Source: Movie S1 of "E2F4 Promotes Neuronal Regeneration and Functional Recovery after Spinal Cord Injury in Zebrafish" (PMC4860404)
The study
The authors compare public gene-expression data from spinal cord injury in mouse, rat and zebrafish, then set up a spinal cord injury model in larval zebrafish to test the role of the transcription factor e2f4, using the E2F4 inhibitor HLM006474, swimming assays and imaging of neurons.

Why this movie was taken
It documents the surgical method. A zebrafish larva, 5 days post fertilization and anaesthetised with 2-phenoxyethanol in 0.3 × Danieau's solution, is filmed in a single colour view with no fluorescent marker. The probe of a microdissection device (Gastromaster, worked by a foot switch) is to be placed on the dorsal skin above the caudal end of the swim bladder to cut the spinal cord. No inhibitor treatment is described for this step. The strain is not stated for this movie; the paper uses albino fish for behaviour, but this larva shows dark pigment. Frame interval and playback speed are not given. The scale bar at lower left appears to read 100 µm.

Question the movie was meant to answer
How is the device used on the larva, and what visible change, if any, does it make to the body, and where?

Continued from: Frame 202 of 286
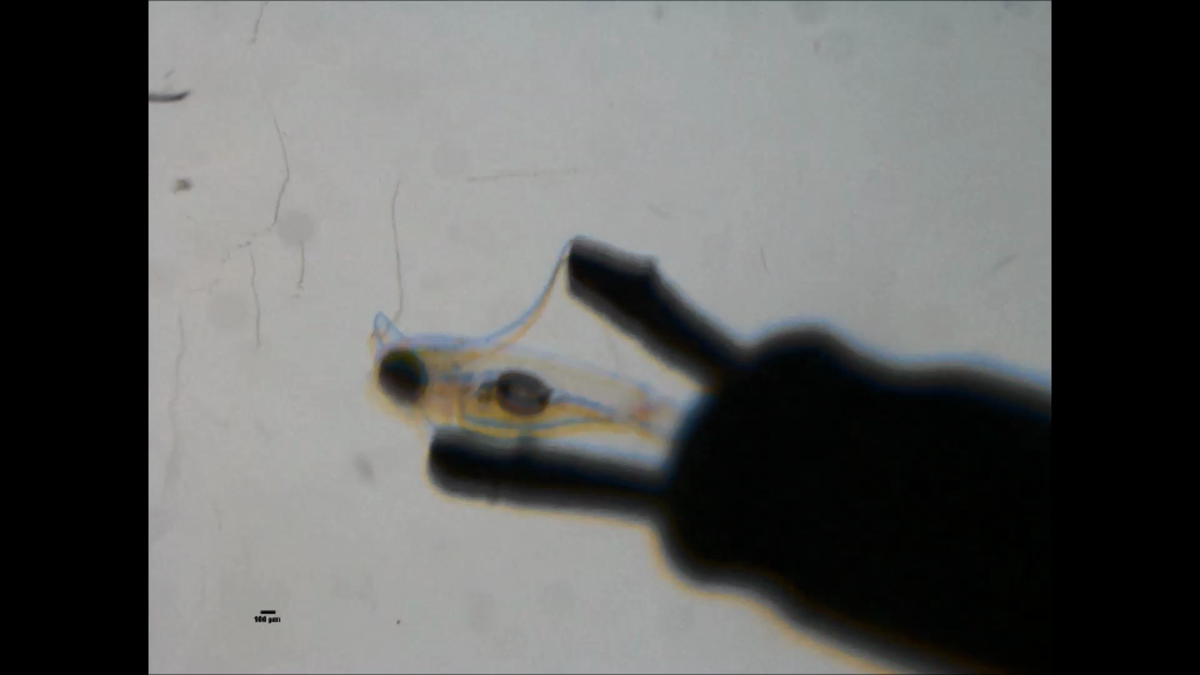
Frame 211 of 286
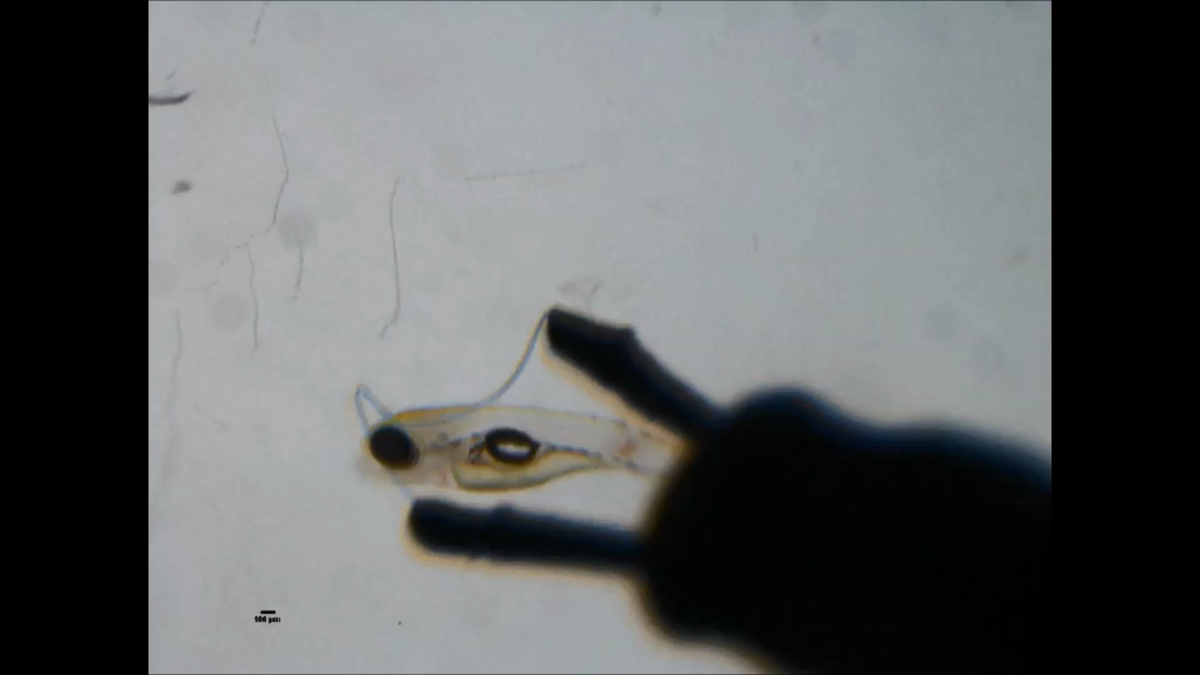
The wounded larva is still shifted without any effort of its own. Its head follows the wire ventrally by nearly 500 µm, the swim bladder by roughly 350 µm and the red patch by about 250 µm, so the body keeps pivoting around a point further caudal, with no bend in the visible trunk. The body sharpens abruptly at frames 208–209 while marks on the dish look much the same, so the larva probably settled in depth, though refocusing could contribute.

The sharper view strengthens the wound reading that defocus had limited. The smooth dorsal edge breaks above the red patch, and the pigmented edge behind it steps ventrally, as if skin and dorsal muscle were cut or displaced. The patch keeps its distance behind the swim bladder, fitting erythrocytes trapped in torn tissue, with no obvious spread. Swim bladder and gut outline look intact, so injury appears local. The cord remains unresolved.

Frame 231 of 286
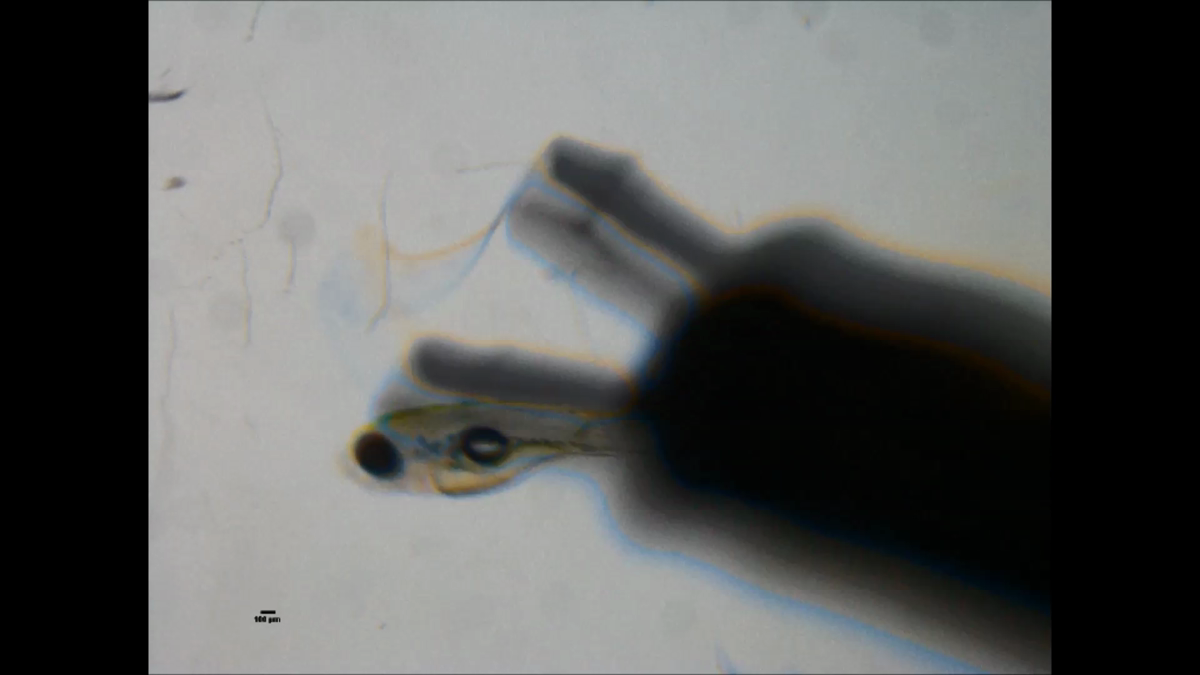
The wounded larva still moves as a limp body, and the blood in its trunk stays where it was. By frame 220 it has shifted ventrally in small steps with the probe, by roughly 180 µm. The reddish patch keeps its distance behind the swim bladder and does not visibly spread, which fits erythrocytes held in torn tissue with no obvious renewed bleeding.

By frame 228 the probe blurs and sweeps dorsally, so it is probably being lifted away. By frame 231 the larva has drifted back dorsally and toward its head end by 100–200 µm, most likely drawn by the wake or brushed by an arm. Its eye and swim bladder also appear about 10% closer together. A tilt, roll or change in depth explains this better than muscle contraction, because the visible trunk shows no bend. The back looks darker where the blurred arm overlies it, so that is probably shadow. The probe now covers the wound, so neither its state nor the cord's can be judged.

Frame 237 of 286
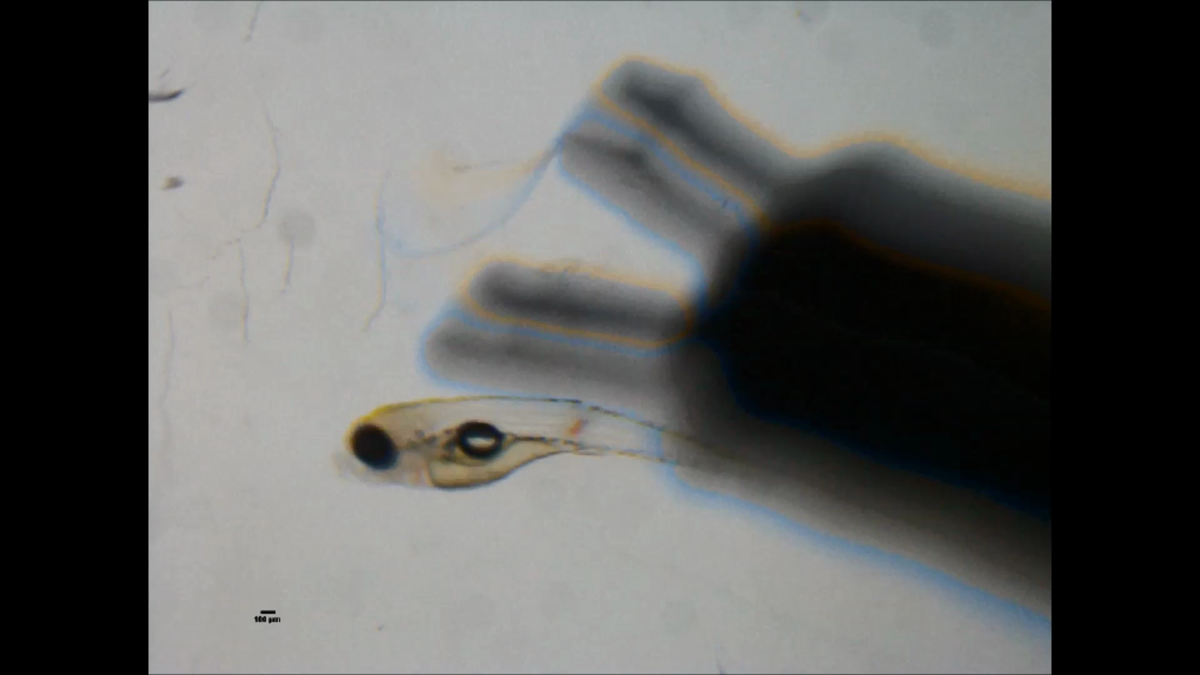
The wound persists as the probe lifts away: the larva shows a local injury with blood still held in it. By frame 237 the blurred probe has swept further dorsally and the fish has shifted only about 50–70 µm dorsally, with no tail beat, fitting a limp body left behind. The back looks pale again once uncovered, so its earlier darkening was the probe's shadow.

The sharper view shows the dorsal outline interrupted above the reddish patch, with a pale oblique line running from that break toward it, probably a cleft through skin and dorsal muscle. The patch remains about 600 µm behind the swim bladder and compact, consistent with trapped or clotted erythrocytes. The dorsal edge slopes more steeply behind the break, from displaced tissue or normal taper. The ventral outline looks unbroken. The cleft lies across the cord's expected path, but severance remains unseen.

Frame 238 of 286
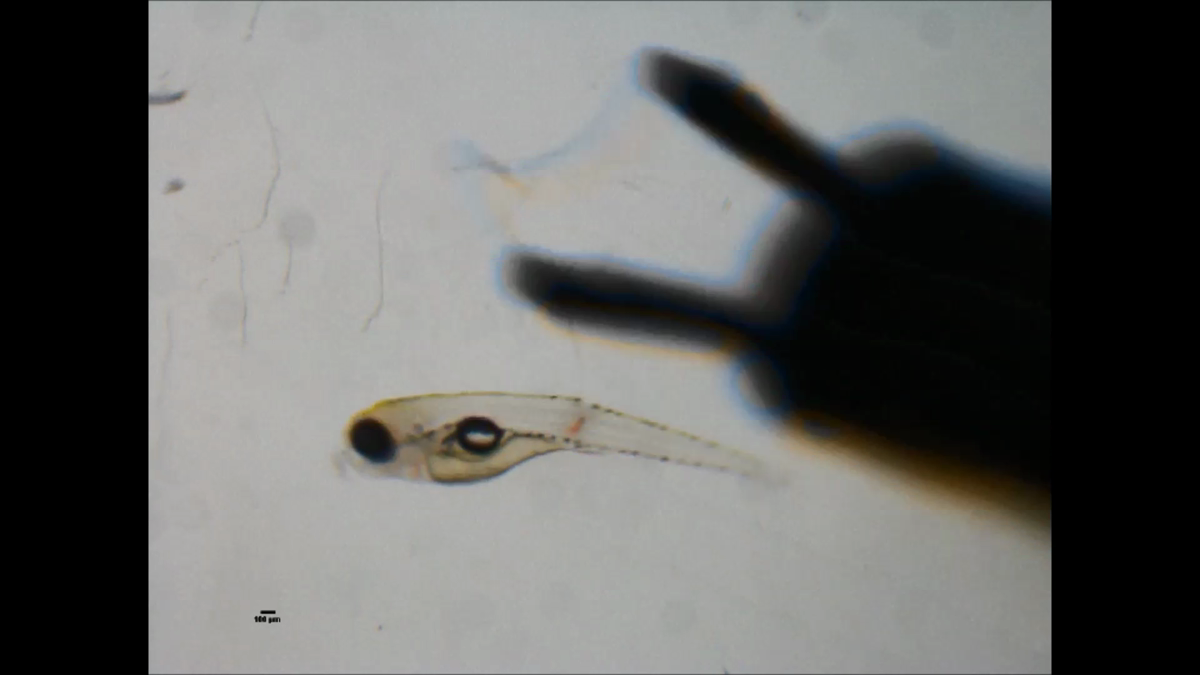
The wounded larva lies limp as the probe withdraws, and its uncovered tail shows that the visible damage is confined to one level of the trunk. The body shifts only about 40 µm dorsally while the probe moves much further, which fits slight fluid drag. The tail shows no bend suggesting motor output, although two successive views are too few to test for paralysis, and anaesthesia would also keep it still.

Behind the break, the dorsal and ventral melanophore rows continue toward the tail, with no second lesion. The dorsal edge is straight on either side of the break but turns by about 13° there. At the same place it bent by only roughly 4° early in the movie, before the tissue changed. Taper alone therefore does not explain the steepness behind the break; the trunk has probably sagged or its cut dorsal muscle pulled back at the wound, though a different roll could add to it.

The reddish patch remains compact beneath the break, and the pale cleft still leads toward it, consistent with erythrocytes held in cut muscle. The cord, and therefore its severance, remains unresolved.

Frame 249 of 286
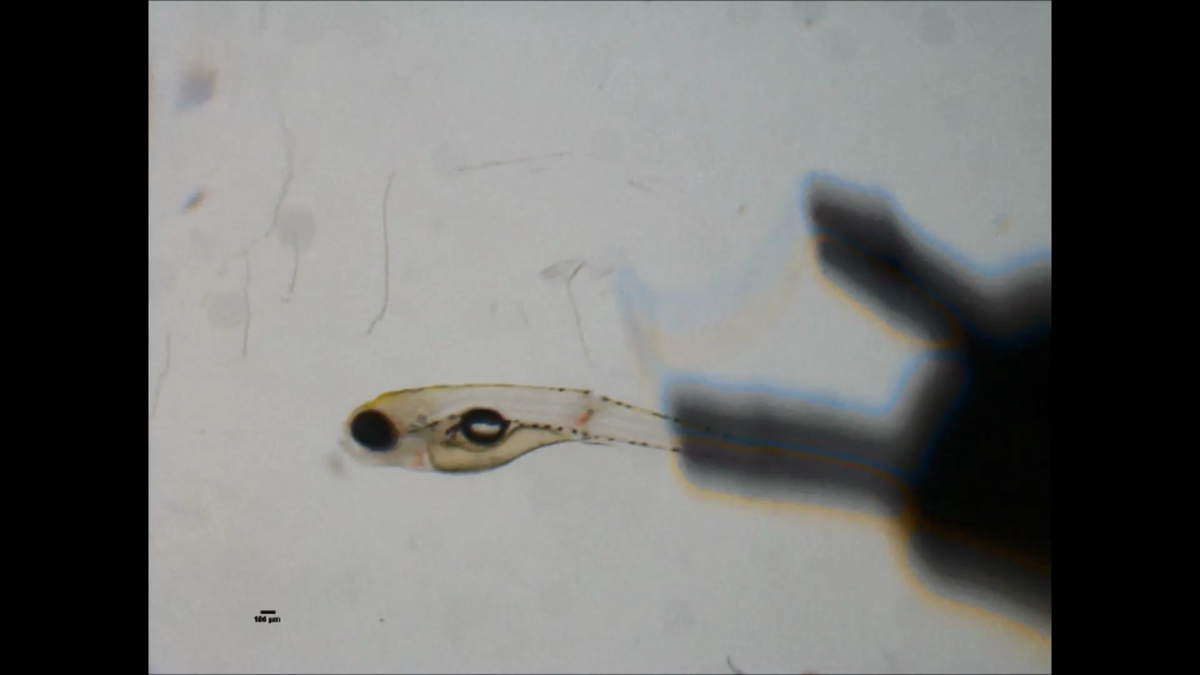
The larva remains limp, and its wound holds its form as the probe passes over the tail. By frame 245 the probe has swept back toward the tail, and the body has risen dorsally by about 50 µm, with the trunk and tail also slipping slightly caudally. Loose particles ahead of the fish shift caudally in the same step, so fluid flow probably carried it. By frame 249 the blurred arm overlaps the tail without bending or dragging it, so it probably lies above the fish.

In sharper focus, the dorsal outline breaks at one level, with a narrow pale cleft running from it toward the red patch. The patch stays compact about 600–650 µm behind the swim bladder, fitting erythrocytes held in torn tissue without obvious further bleeding. A faint red area behind and below the eye, probably blood in the heart or gill region, supports that reading, though no heartbeat can be judged. The cleft reaches the cord's expected depth, but severance remains unseen.

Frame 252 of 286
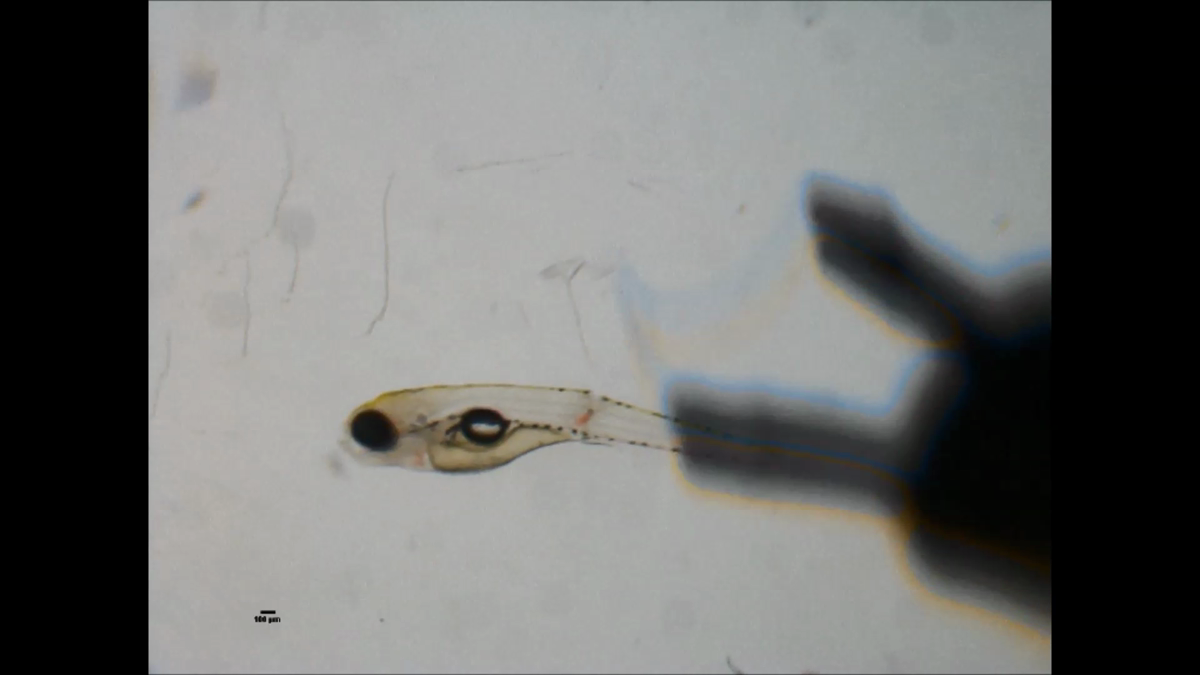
The wounded larva cannot be followed in time here: these frames repeat one held view, probe and loose particles included. Their sameness therefore says nothing about bleeding, clotting or movement.

The sharp view does help define the extent of damage. The two dorsal melanophores on either side of the break are about 135 µm apart, compared with about 100 µm before the cut, while the spacing of their neighbours is unchanged. Most of the gap in the row is thus normal spacing, and the wound has opened the back by roughly 35 µm. The ventral row passes beneath the wound without a gap or sharp kink. The cut therefore probably opened the dorsal skin and muscle but left the ventral trunk joined, perhaps with the stiff notochord still supporting it. The cord would lie within the damaged dorsal part, but its severance remains unseen, and stillness under anaesthesia could not test it.

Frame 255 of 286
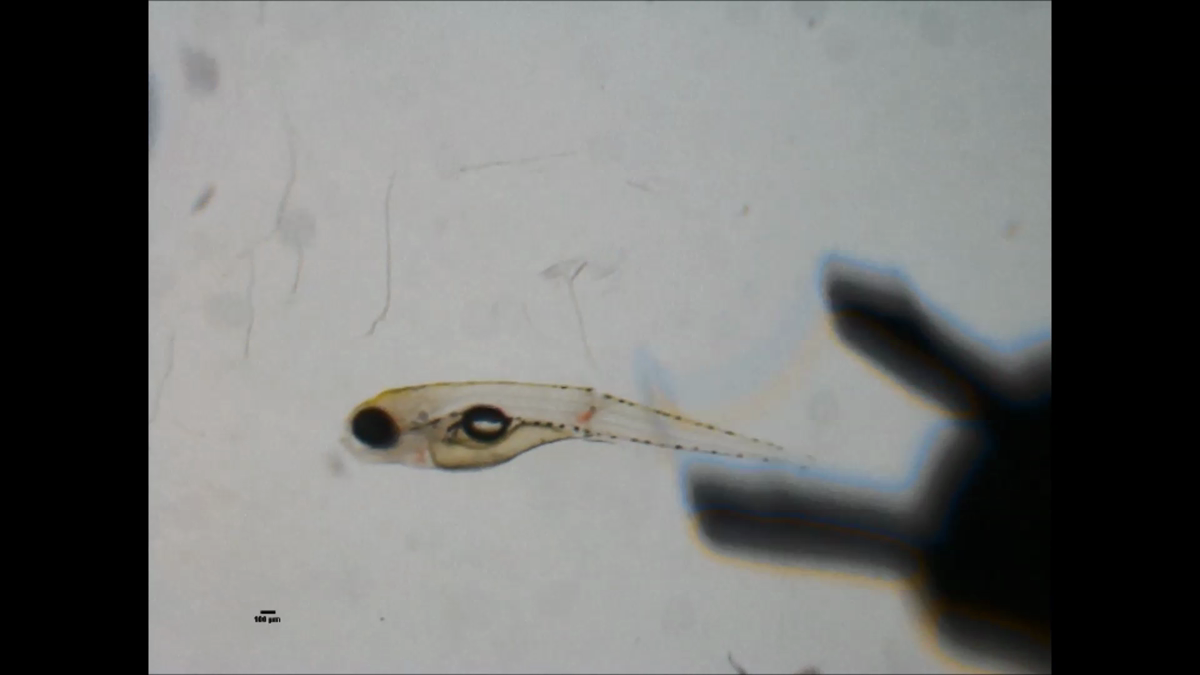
The wounded larva stays limp while the probe clears its tail, and the whole caudal body is now exposed as straight and intact. The arm sweeps ventrally across the tail by roughly 500 µm, yet the fish shifts only about 20 µm dorsally and the tail is not dragged, which supports the earlier view that the arm passed above it. No bend suggests motor output, but anaesthesia alone could explain that.

The dorsal and ventral melanophore rows converge smoothly toward the tail tip with no second gap; the faint band crossing them behind the wound is the defocused wire. The single break lies about halfway along the visible body, near where the gut tapers toward the vent, so it sits caudal to the intended swim-bladder level. If the cord is cut there, mainly tail circuits would lose their descending input. The red patch remains compact, with no obvious further bleeding, and severance is still unseen.

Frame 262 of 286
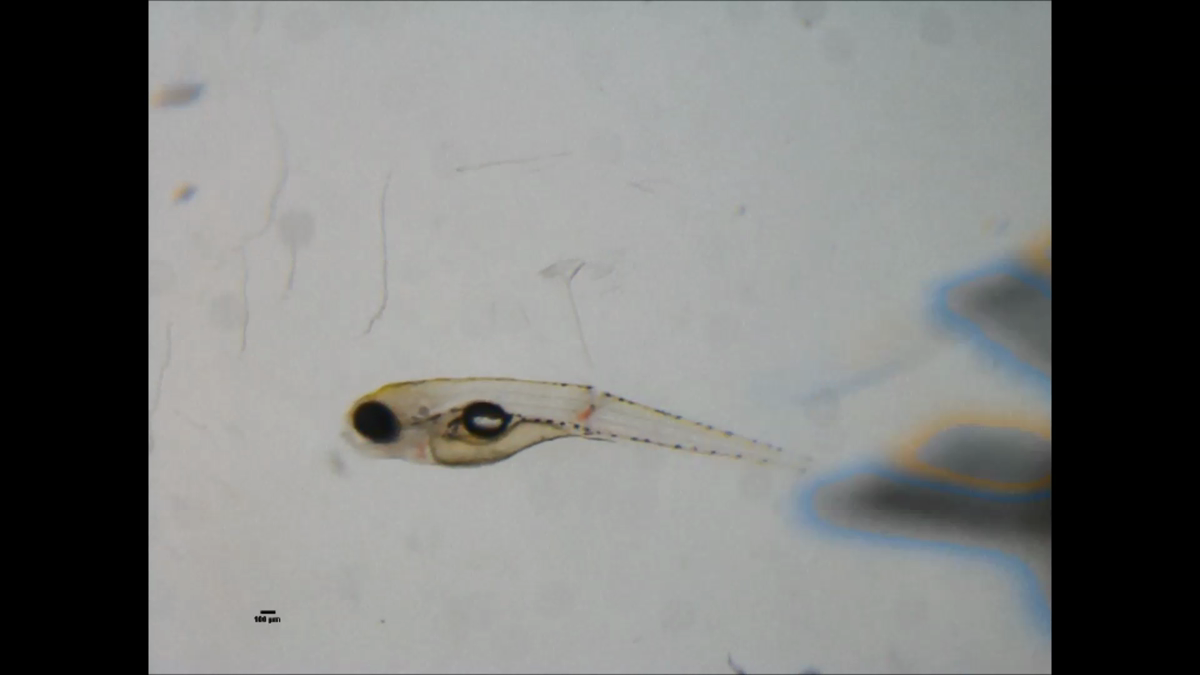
The wounded larva stays limp as the wire lifts clear, leaving one stable lesion. The probe withdraws past the tail mostly between frames 259 and 262, blurring as it goes. Meanwhile the head moves only about 30 µm dorsally, the tail tip hardly at all, and no bend appears. Marks on the dish shift slightly too, so part of even that may not be the larva's own movement. Loose particles ahead of the fish drift further, so fluid is still stirring while the larva probably rests on the dish.

With the wire gone, the faint band behind the wound disappears, confirming that it was not a second injury. The dorsal break, pale cleft and red patch keep their form, and blood does not visibly spread along the muscle segments or into the fluid. This fits erythrocytes trapped or clotted in torn tissue. No wound closure is visible, and cord severance is still unproven.

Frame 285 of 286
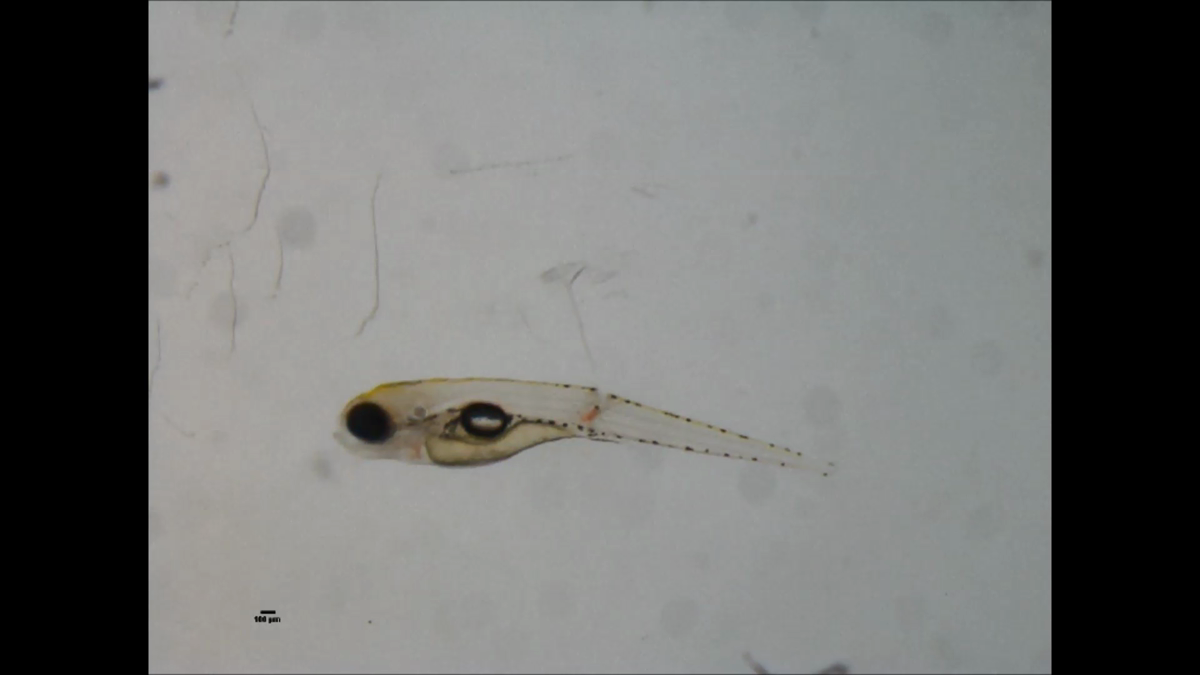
The larva ends the sequence limp, with one focal wound and no sign of a motor response after the probe has left, by frame 270. The head and tail tip move slightly apart, but dish marks spread outward too, so this reflects a change in focus or magnification rather than muscle activity or trunk stretch.

The sharper tail shows melanophore rows continuing to its tip without another lesion. The dorsal skin edge is open for roughly 70 µm above a pale cleft, and the back turns by about 12° there, while the ventral row is continuous. The reddish patch stays compact, fitting erythrocytes trapped or clotted in torn muscle, without visible renewed bleeding or closure.

The movie thus supports a localized dorsal injury, about 600 µm behind the swim bladder's caudal edge and at the level the wire crossed before the cut, rather than broad trunk damage. The cleft probably crosses the cord, but testing severance would need labelled axons, or swimming after recovery from anaesthesia. In other studies, axons bridge such a larval lesion in a day or two (PMC5526933), beyond this recording.

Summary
The larval cord relays brain commands to trunk and tail motor circuits, so cutting it should isolate the circuits behind the cut. In frames 1–165 the anaesthetised larva is limp; the probe or its fluid wake probably pivots it, and no C-bend or tail beat appears in the sampled views. Damage probably starts here. From about frame 54 a wisp and specks leave the back where the wire crosses it, from about 61–65 dark rough material gathers along the wire inside the trunk, and by 158–165 the skin edge is dark and ragged.

At frame 167, after an apparent edit or unrecorded interval, the wound is open: the dorsal skin is notched at that same level, and a reddish patch, probably erythrocytes from torn vessels, lies deeper in the trunk. In frames 167–228 the probe hides, then shifts, the limp larva. It withdraws from about frame 228 and has left by frame 270. The pale cleft and patch persist to frame 285 without visible spread or closure. The cord is never resolved, and anaesthesia alone could explain the stillness.

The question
The movie answers this largely for the body surface, not for the cord. The device is held with its wire loop across the trunk behind the swim bladder (frames 1–165), where tissue along the wire darkens and sheds material, then is withdrawn (frames 228–270). The visible change is one focal wound about 600 µm behind the swim bladder's caudal edge: a skin break of roughly 70 µm, a cleft and a reddish patch. It lies between the same two dorsal melanophores that the wire crossed; these were about 100 µm apart before and 130–145 µm after. Frames 54, 91, 165, 167, 249 and 285 show the sequence best. The swim bladder, gut outline and ventral melanophore row look intact. The wound lies further caudal than the described target. The final opening of the cut is not seen, the foot switch is out of view, and cord transection is unproven. Many frames repeat a held view, so brief events and exact timing are lost.

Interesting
1. The reddish patch stays compact from frame 167 to 285. Erythrocytes may be clotting or simply trapped between torn muscle fibres. I am fairly sure it is blood, because a similar red area near the heart is visible before the wound (frame 165), but unsure why it stays put. Coagulation by the device is another possibility. Labelled erythrocytes and thrombocytes, with longer filming, would test this.

2. The back turns by about 12–13° at the break (frames 238–285), against roughly 4° early on and about 10° under the wire at frames 151–165, while the ventral row stays nearly straight. Cut dorsal muscle may have retracted over an intact notochord, starting while the wire was in place. Confidence is moderate to low, because the early estimates scatter by several degrees and roll differs. Muscle and notochord reporters, imaged before and after, would help.

3. The cleft spans skin and probably muscle as well as the cord's expected path. Later swimming deficits could therefore reflect muscle damage or blood loss, not only lost descending input. I am moderately sure of the wider damage. Sham cuts sparing the cord, with labelled axons, would separate these causes.

